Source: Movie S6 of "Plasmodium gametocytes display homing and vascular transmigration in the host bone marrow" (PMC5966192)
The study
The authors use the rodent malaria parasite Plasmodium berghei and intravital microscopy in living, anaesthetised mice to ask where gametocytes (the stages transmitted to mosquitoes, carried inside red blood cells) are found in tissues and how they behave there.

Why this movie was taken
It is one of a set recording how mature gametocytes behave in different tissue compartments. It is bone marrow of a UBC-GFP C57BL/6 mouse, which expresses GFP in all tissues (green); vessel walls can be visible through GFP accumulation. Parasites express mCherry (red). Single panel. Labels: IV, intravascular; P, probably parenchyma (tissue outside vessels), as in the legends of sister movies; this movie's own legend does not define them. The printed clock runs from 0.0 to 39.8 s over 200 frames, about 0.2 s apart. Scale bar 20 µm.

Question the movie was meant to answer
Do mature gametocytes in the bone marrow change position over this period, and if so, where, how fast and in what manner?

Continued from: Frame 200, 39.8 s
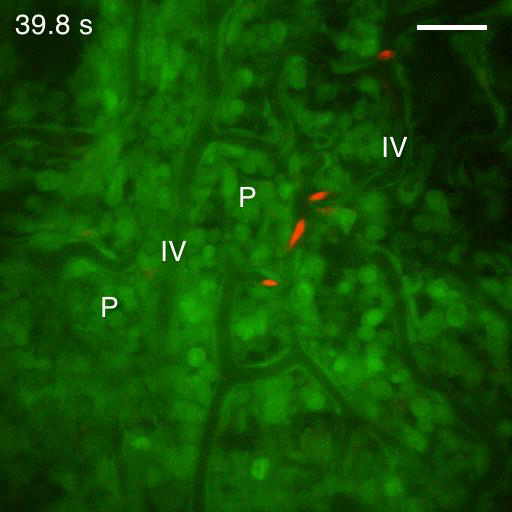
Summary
Bright mCherry-positive parasites here travel inside blood vessels. The crescent at 0.0 s first looked parenchymal, but 0.2 s later an empty, GFP-walled lumen lay in its place. One feeding vessel supplies two routes: a curved capillary leading to a wide vessel (3.0, 18.2, 25.8, 33.4 s), and a sister vessel that passes the weak streak toward the lower loop (2.6, 13.0, 35.2, 39.8 s). Each fills and clears within 0.2 s. Arrivals are no more grouped in time than chance predicts, so nothing shows pulsed flow. Many frames that seem to show files or ribbons fit one fast cell met repeatedly by the advancing scan line. A third, bending vessel carried no bright parasites for 18 s while faint signal in it crept outward. A GFP-bright cell, probably a leukocyte, then slid through (18.4-20.2 s), and parasites followed in about half the later frames. The tissue shifts rhythmically, about 1.9 times a second, as expected from breathing, which changes the focus. A weak streak and two faint spots keep their places.

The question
Yes, bright parasites change position: they appear in and leave vessels whose walls stay sharp. No cell can be followed securely between frames, because most cross the field in less than 0.2 s. Repeated recording within a frame gives about 0.9-1.5 mm/s, if those profiles are one cell and a scan takes about 0.2 s. Published marrow values are about 2 mm/s in arterioles and 0.2 mm/s in sinusoids [PMC7156750], so transport is passive and arteriole-like. The earlier 100-250 µm/s estimates probably joined different cells. Apparent stalls (24.6-25.0 s) were empty in between. No parasite visibly crawled through parenchyma or crossed a vessel wall. The stationary signals could be arrested parasites, but mCherry alone does not prove that, nor that the moving parasites are mature gametocytes.

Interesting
The bending vessel switches from near-stagnant to flowing just as a GFP-bright cell passes (18.4-20.2 s). The timing is clear; that a leukocyte had plugged it is a guess, since the plug lay outside the visible lumen. If so, transient leukocyte plugging could decide which marrow vessels gametocytes enter. Labelling leukocytes and plasma, and watching many such vessels for minutes, would test it.

The weak, broken streak persists just outside a busy lumen. In a sister movie (S5), arrested gametocytes are compact and bright in nearly every frame; this streak is fainter and broken, so remnants in a phagocyte or autofluorescence are at least as likely. A gametocyte-specific reporter, spectral imaging and an uninfected control would separate these.

Profiles range from compact, 4-8 µm, to ribbons of about 40 µm, longest where the vessel descends with the scan and shortest where it runs against it. Deformation of mature gametocytes therefore cannot be judged here. Faster imaging, or the same field with the scan direction reversed, would settle cell number, speed and shape.

